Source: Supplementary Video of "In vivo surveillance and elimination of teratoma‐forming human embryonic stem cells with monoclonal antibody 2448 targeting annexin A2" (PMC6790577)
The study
The authors work with ch2448, a chimerised monoclonal antibody (human IgG1 backbone) raised against human embryonic stem cells (line HES-3) that recognises Annexin A2. They test how it interacts with these cells and whether it could be used against undifferentiated cells in stem cell-derived therapies.

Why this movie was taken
To follow the antibody on live cells. Biotinylated ch2448 was coupled to pHrodo Red avidin, a dye that fluoresces most strongly at low pH, such as in endosomes, and 20 µg was added to a live HES-3 culture. Imaging was on a DeltaVision microscope. There is one panel: the grey image appears to be transmitted light, and the yellow/orange overlay is presumably the pHrodo signal (the file has no colour key). The printed clock runs from about 0 to 66 h over 133 frames, so about 30 min per frame. Scale bar 15 µm. No untreated control is shown.

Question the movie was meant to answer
Does the pHrodo signal change over time in the culture, and if so, when and where?

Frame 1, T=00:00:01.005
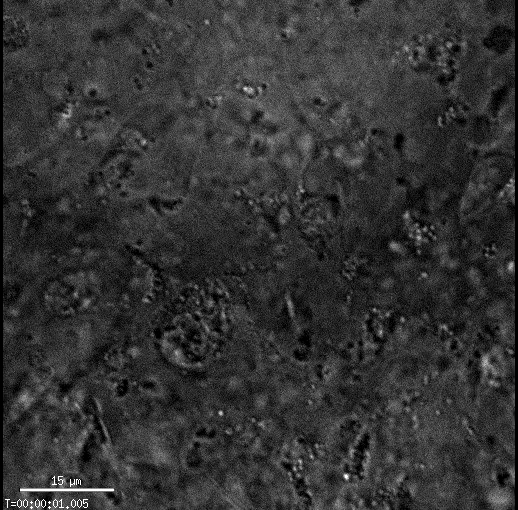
Human embryonic stem cells grow as tightly packed, adherent colonies, and this HES-3 culture appears to be a near-continuous layer, with few cell borders resolved in transmitted light. Clusters of refractile granules, probably vesicles and lipid droplets around nuclei, mark individual cells. One rounded, heavily granular body, roughly 12–14 µm across, stands out; it could be a rounded or stressed cell, but one frame cannot decide.

Annexin A2 is a calcium-dependent, phospholipid-binding protein that works largely on the inner face of the plasma membrane and on endosomes, but some is displayed at the cell surface, where ch2448 can reach it. From other systems, an antibody bound to a surface antigen can be carried in by endocytosis, passing through early endosomes (about pH 6) to late endosomes and lysosomes (below about pH 5.5). The pHrodo-avidin attached to ch2448 should brighten along that route, so it reports acidification of its surroundings rather than binding itself.

At the clock's start no pHrodo signal is visible in any cell, including the granule-rich ones. Any ch2448 present is therefore not detectably in acidic compartments; the frame cannot tell whether it is already bound at the neutral cell surface or still free in the medium.

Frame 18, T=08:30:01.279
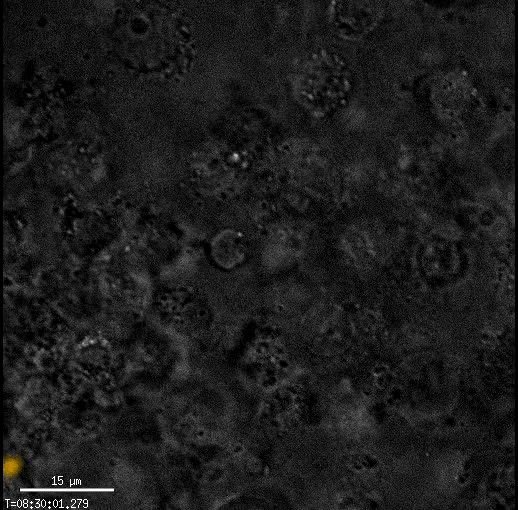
The HES-3 layer loses its flat, continuous form and becomes a disordered set of rounded bodies. Before about 5 h the view changes too completely between half-hourly frames to follow single cells, so a focus or stage shift may add to the real change. What can be followed is swelling and collapse. At 5.5 h smooth, sparsely granular spheres about 18 µm across press together; two reach about 20–22 µm at 6.5 h, and by 7 h both outlines are gone. One is replaced on the spot by a 12 µm sphere that condenses to about 9 µm by 7.5 h, the other by a granular patch. Failing volume control and then membrane rupture, as in oncosis (PMC11393741), probably explains this. Some other antibodies kill human embryonic stem cells by oncosis (PMC6888136), but light stress and culture conditions cannot be excluded without a control.

The first pHrodo signal appears at 6.5 h: one focus about 2.5–3 µm across, cut by the edge of the field, so it may have drifted in already bright. Clustered acidic endosomes, engulfed debris or an aggregate of conjugate could look like this. All other cells stay dark, so detectable signal lags the swelling.

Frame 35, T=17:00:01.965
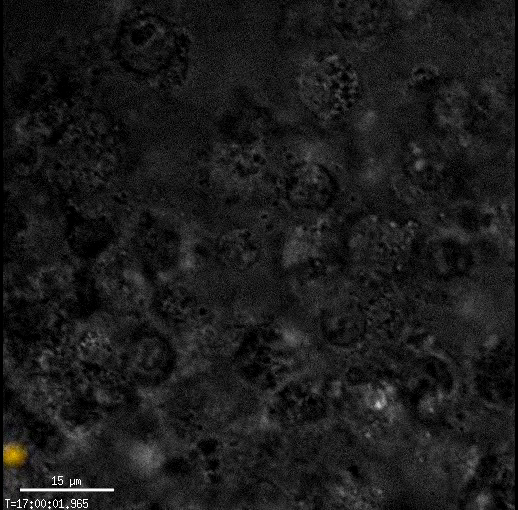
The rounded HES-3 cells have entered a slow, nearly static phase: most granular bodies keep their places over 8.5 h, and none visibly respreads or rebuilds a flat layer. This fits severely injured or dying cells better than a brief, reversible rounding. Condensation continues in some: where another swollen sphere stood at 5.5–6.5 h, a faint ring about 12 µm across at 8 h becomes a dark-edged body of about 8 µm by 13 h and slightly less by 17 h, perhaps the nucleus and remaining cytoplasm of a collapsed cell. One smooth sphere, about 6 µm across, holds its outline while dark inclusions gather inside it by 13–14 h. By 17 h only a granular patch remains there, so it probably collapsed or ruptured, though a focus shift could also hide its edge.

The pHrodo signal stays a single focus about 3 µm across. It shifts by about 2 µm relative to its neighbours, mostly before 11.5 h, and comes more fully into the field, which explains its slight apparent growth. Its steady brightness suggests a retained acidic compartment, engulfed material or an aggregate of conjugate. In IGROV1 ovarian cancer cells, dye-labelled 2448 entered within 15 min and less did so after azide (PMC5862572), so the darkness elsewhere suggests little active uptake, impaired trafficking or signal below the display threshold.

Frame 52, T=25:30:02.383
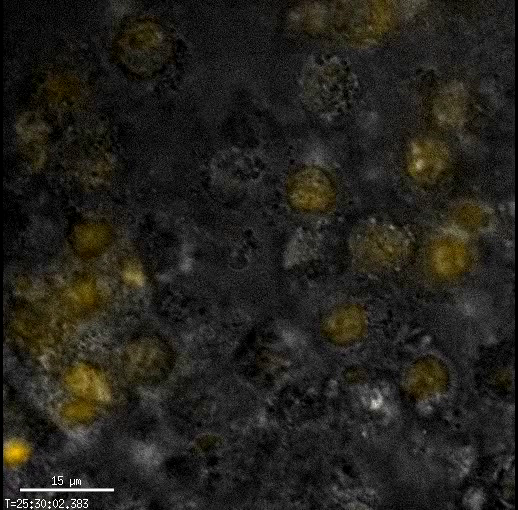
The pHrodo signal spreads from one focus to many of the rounded HES-3 bodies, which become visible one after another without moving. One body is faintly labelled at 17.5 h, four by 18.5 h, and about two dozen by 25.5 h. Each brightens gradually over hours, so the earlier darkness was largely a delay rather than a lasting lack of signal. Two of the early ones, appearing at 18.5 and 19 h, are condensed remnants lying where swollen spheres stood at 5.5–6.5 h. There, collapse came about 11 h before detectable label.

Bodies that appear first also brighten fastest, so much of the stagger may come from stronger bodies crossing a display threshold earlier rather than from separate switches. Acidifying medium therefore cannot be excluded by the staggered onset, although unequal brightness still needs unequal conjugate or pH.

The signal fills most of each 7–9 µm body instead of forming distinct puncta. Crowded, out-of-focus endosomes could look like this. Given the collapse, failing membranes may be letting the conjugate in to bind internal Annexin A2 or, through avidin's positive charge, nucleic acids, or lysosomal acid may be leaking. Autofluorescence of dying cells remains possible without a control.

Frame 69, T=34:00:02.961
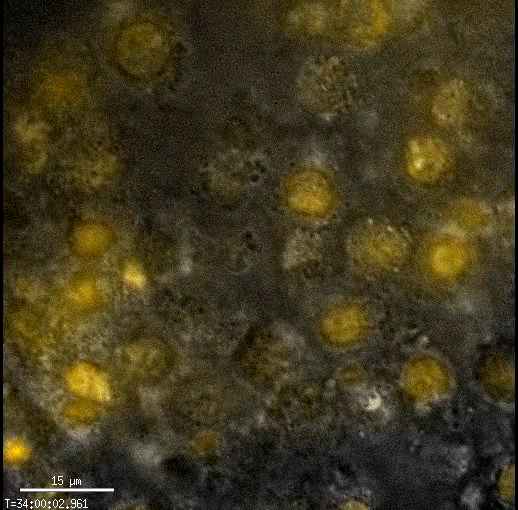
The rounded HES-3 bodies keep gaining pHrodo signal in place, with little movement, respreading or visible loss from labelled bodies. Those lit by 25.5 h brighten gradually, and late responders join: a body at the field's edge strengthens from about 27 h, and the coarsely granular ones show a weak signal by 34 h, little above their surroundings.

Signal still fills whole bodies, sometimes with a brighter core, rather than resolving into moving puncta. Given their immobility, this fits progressive conjugate entry or retention in dying cells better than active endosomal traffic, though blurred lysosomes remain possible.

A diffuse haze also builds between bodies, clear from about 27 h, leaving one margin of the field dark. It accounts for roughly half of the brightening of a typical body over these hours; the rest is the body's own. The haze could be out-of-focus labelled cells, leaked conjugate or debris, or local acidification. The dark margin argues against evenly acidified medium, although a display threshold could also draw that boundary. A compact particle about 2 µm across shines beside the bodies at 33.5 h and is gone in the next frame, so labelled material also floats free.

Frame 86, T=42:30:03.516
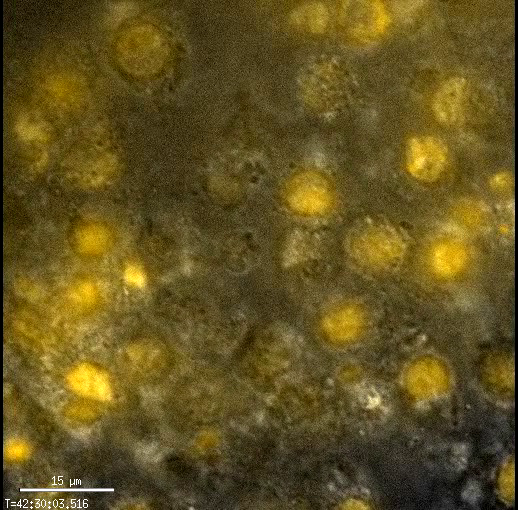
The HES-3 bodies go on brightening in place at about the same pace as before, and none visibly divides, respreads or loses its signal. Much of that gain is shared with the haze, which roughly doubles over 8.5 h; the excess of a typical body over its surroundings rises less. Conjugate held by the bodies is therefore increasing more slowly than the raw brightness suggests. Their immobility strengthens the case for dead or dying cells retaining conjugate.

The main late arrival is a small body that shows as a diffuse spot by about 37 h, is compact by 38 h, blurs again at 40.5 h and is about 4 µm across. At that size it is more likely a cell fragment or apoptotic body moving through focus than a whole cell newly taking up ch2448. A bright particle close to it at 36.5 h and a focus of about 1–1.5 µm at 42.5 h each last one frame here or have just appeared, which favours drifting labelled debris over acidic vesicles.

The haze also encroaches on the dark margin, consistent with spreading leaked conjugate, out-of-focus label or gradual acidification. Two coarsely granular bodies stay slightly brighter than this haze and a third does not, so the weak signal I assigned to them at 34 h is only partly their own.

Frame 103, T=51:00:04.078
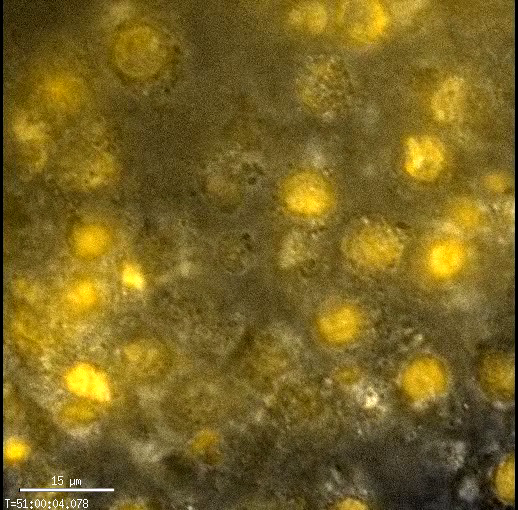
The HES-3 bodies remain in a retention phase, with no division, respreading or rupture visible over 8.5 h. Most keep their size and neighbours, and their small common displacement is field drift rather than migration. The haze between bodies rises by about 30%, more slowly than in the preceding hours, and most of the gain in labelled bodies is this shared rise: in those not yet saturated, the excess over the surroundings changes little. This fits dead or dying cells whose own uptake or binding nears a limit while conjugate, out-of-focus label or acidity still builds around them. Display saturation hides any further gain in the brightest bodies.

The small late-arriving body fades, becomes compact again at 49.5 h and blurs by 51 h, so it is probably a loose fragment moving through focus. The tiny focus near it is gone by 43 h, and another appears briefly elsewhere at 44 h, as expected of drifting labelled debris. The dark margin brightens slightly but persists, so the haze is still not uniform.

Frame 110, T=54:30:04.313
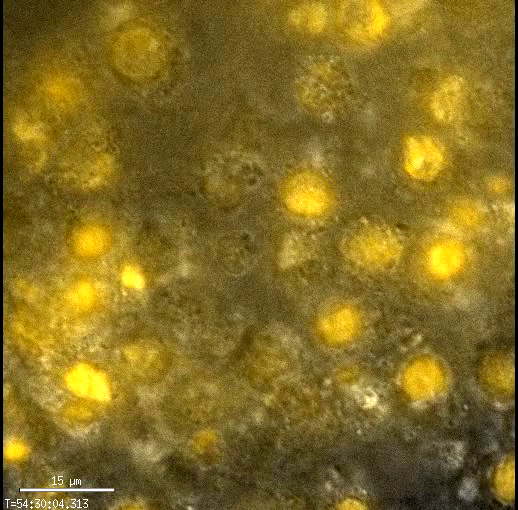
The HES-3 bodies remain in the retention phase described earlier. Over 3.5 h none divides, respreads, ruptures or newly switches on, and neighbours keep their positions. pHrodo signal still climbs steadily: the haze gains about 13%, and labelled bodies brighten with it while their excess over the surroundings stays level. The continuing rise is therefore mostly common to the field, such as accumulating conjugate, out-of-focus label or slow acidification, while the bodies' own entry or binding may be near a limit. Saturated display could hide further gain in the brightest ones.

One labelled body shows its signal more clearly as a lobed, notched mass inside a paler rim, rather than an even fill. The conjugate may be concentrated in condensed cytoplasm or a shrunken nucleus while a vacuole or bleb excludes it. Without a nuclear or membrane marker this is a guess, and a small focus change could also reveal the notch.

The small late-arriving body alternates between compact and blurred, supporting a loose fragment moving through focus rather than repeated changes in acidity. The dark margin remains.

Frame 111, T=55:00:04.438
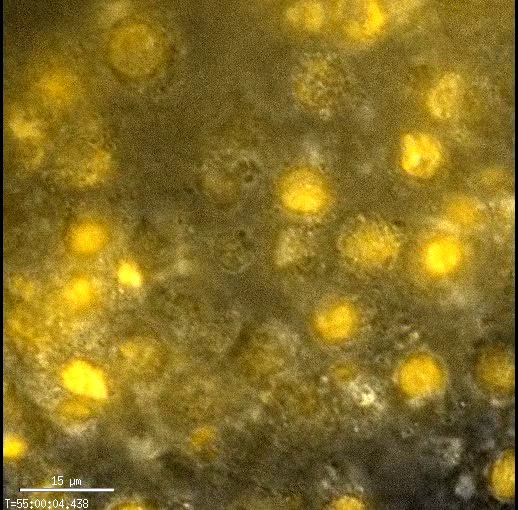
The HES-3 bodies did not visibly change state in this half hour: none switches on, divides, respreads or ruptures, and labelled bodies hold their pHrodo signal at about the same level. All of them shift together by roughly 0.5–1 µm, which is field drift rather than migration. Whatever set the signal, whether conjugate entry, binding or acidification, is therefore slow on this timescale, as expected of dead or dying cells retaining conjugate.

The small late-arriving body is the exception. It goes from compact to a faint, diffuse patch while neighbouring bodies keep their brightness and sharpness, so a loose fragment leaving focus is still more likely than a sudden loss of acidity. The lobed, notched signal survives the drift, so it is probably a real uneven distribution of conjugate inside that body, though its identity remains unknown.

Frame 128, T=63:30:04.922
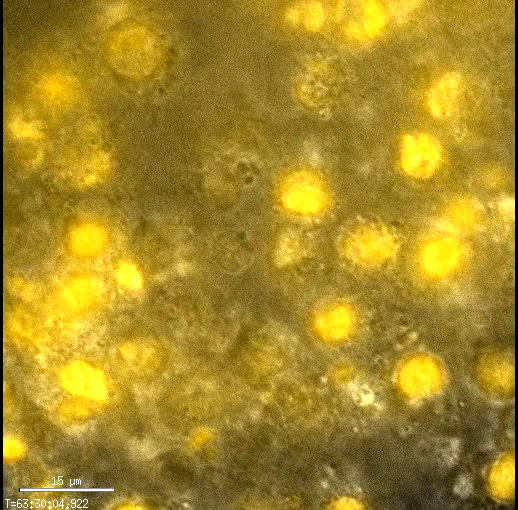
The HES-3 bodies remain immobile while pHrodo signal keeps rising: over 8.5 h, none visibly divides, respreads or empties. Most labelled bodies brighten gradually in place, several changing from textured amounts of signal to nearly uniform, saturated fill.

Most of this rise is shared. The haze between bodies gains about a third and the once-dark margin brightens too, whereas unsaturated bodies gain only slightly beyond their surroundings. That pattern still fits bodies near their own limit of entry or binding, with a slower common change added on top: acidification of the culture, accumulating leaked conjugate, or blurred light from labelled cells above and below. Dying cells short of ATP would struggle to power lysosomal proton pumps, so I favour such passive causes over continued endocytosis. The coarsely granular bodies stay weak, perhaps because they hold fewer binding sites.

The small loose body is compact again at 56.5 h, then blurs, as expected of a fragment crossing focus.

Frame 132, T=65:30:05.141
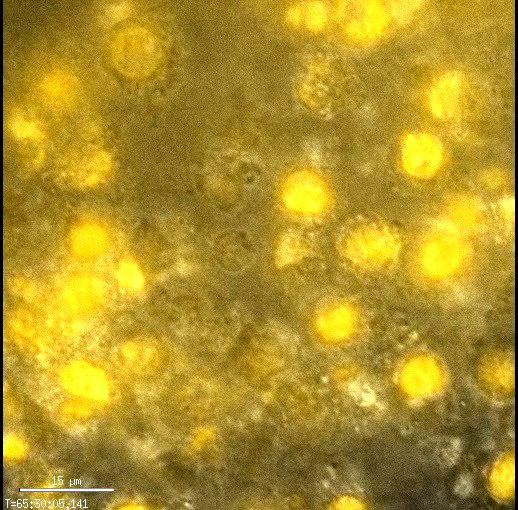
The HES-3 bodies stay in the same retention state: over two hours none divides, respreads, ruptures or newly switches on. pHrodo signal nevertheless still rises, in every frame: the haze gains about 8% in two hours, at least as fast as earlier, while the brightest bodies are already saturated and cannot show more. The change remains one shared by the field rather than one led by individual cells. The bodies' small shared shifts back and forth are stage drift, so the cells themselves show no motility.

One body keeps a bright core inside a rim of weakly labelled granules, as if conjugate were held in condensed cytoplasm or a nucleus while surrounding blebs or vesicles contain little. A surface coat at neutral pH would be dim, so this cannot exclude antibody on the rim. An unlabelled ring about 2–3 µm across shows clearly at 65 h and is gone by 65.5 h, probably a free vesicle or debris crossing focus.

Across the movie, swelling and collapse precede widespread signal by many hours. That order fits entry into or acidification of dying cells, but without a control it cannot show that ch2448 killed them.

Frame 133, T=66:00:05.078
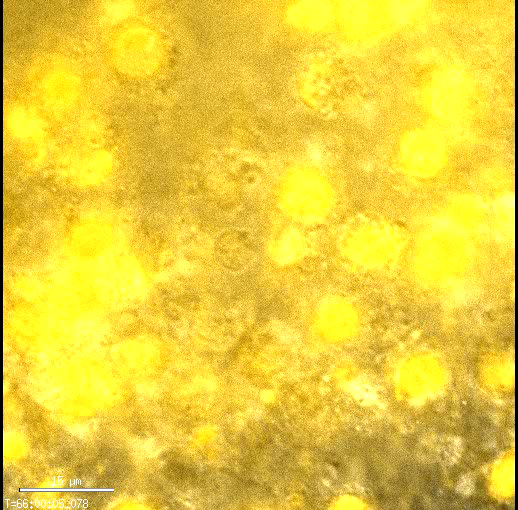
The HES-3 bodies stay where they were, and none divides, respreads or visibly bursts, yet pHrodo signal jumps across the whole field in one half hour, far more than in any preceding hours. Wherever the display is not saturated, the gain is nearly the same: the haze and the dark margin rise by equal amounts, as if a constant had been added. The grey transmitted-light image lifts evenly too. One dense group merges into a saturated mass, but its apparent swelling is clipping of the display rather than cell fusion.

Dozens of cells and the spaces between them cannot plausibly change uptake in step by the same amount. An acid shift should brighten conjugate-rich bodies more than nearly empty margins and would not lighten the transmitted image. Stray light, a changed exposure or a camera offset is therefore the likeliest cause, and I would not count this jump as ch2448 internalisation or as acidification. With no later frame, persistence cannot be tested.

A weakly labelled granular body looks rounder and better filled, probably because its faint edges now reach saturation or focus shifted slightly. A focus of roughly 2 µm that stands out elsewhere was already present in the preceding frames.

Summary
Ch2448 recognises Annexin A2, part of which is displayed at the cell surface. In other cells 2448 is carried inside within minutes by an energy-dependent route (PMC5862572), towards acidic endosomes where pHrodo brightens. Here the HES-3 culture begins as a nearly continuous layer with no visible signal. Over the first hours rounded bodies replace it, though focus or stage shifts may add to that change. Several swell to about 18–22 µm, and by 7–7.5 h some have collapsed into small condensed remnants; none visibly respreads or divides. One small focus enters view or lights up at 6.5 h at the field's edge and remains alone until 17.5 h. Immobile bodies then become labelled, about two dozen by 25.5 h, including condensed remnants of swollen spheres. A haze between them is clear from about 27 h. After about 42 h most of the rise is this shared haze, while bodies gain little beyond it. The jump at 66 h is an almost uniform offset and is probably an imaging change. Endocytosis may explain the early focus, but filling of immobile, collapsed bodies fits dying cells admitting, binding or acidifying conjugate at least as well.

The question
The movie clearly shows that pHrodo signal changes: it is absent until 6 h, limited to one focus from 6.5 h, widespread between 17.5 and 25.5 h, and still rising at 65.5 h. The where is answered partly. Signal lies mainly in rounded HES-3 bodies, is uneven between neighbours, and later also appears as haze around them, which finally dominates the increase. Its subcellular site is unresolved, because it fills bodies rather than forming trackable puncta. The 66 h frame should not set the final level. Without an untreated culture, an isotype antibody or avidin alone, the movie cannot establish ch2448-specific internalisation or killing.

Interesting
Swelling and collapse precede detectable signal by about 11 h in bodies that can be followed. Death or permeabilisation may therefore allow labelling, rather than follow from it. The sequence resembles oncosis, which some other antibodies cause in these cells (PMC6888136). I am confident of the order in this field but not of the cause. Viability dye and caspase reporters, with untreated, isotype and unilluminated cultures, would test it.

Bodies appear hours apart, but those that appear first also brighten fastest. The stagger may thus be one common rise crossing a display threshold, rather than each cell losing integrity at its own time. I am confident of the correlation and unsure of the mechanism. Raw intensities, confocal imaging with LAMP1, a membrane-impermeant DNA dye and a pH-insensitive ch2448 label would separate these.

Some coarsely granular bodies stay little brighter than the haze beside bright neighbours. They may be emptied remnants, carry less Annexin A2, or belong to another cell type. The difference is clear, but the explanation is a guess. Staining afterwards for Annexin A2, OCT4 and DNA would help.

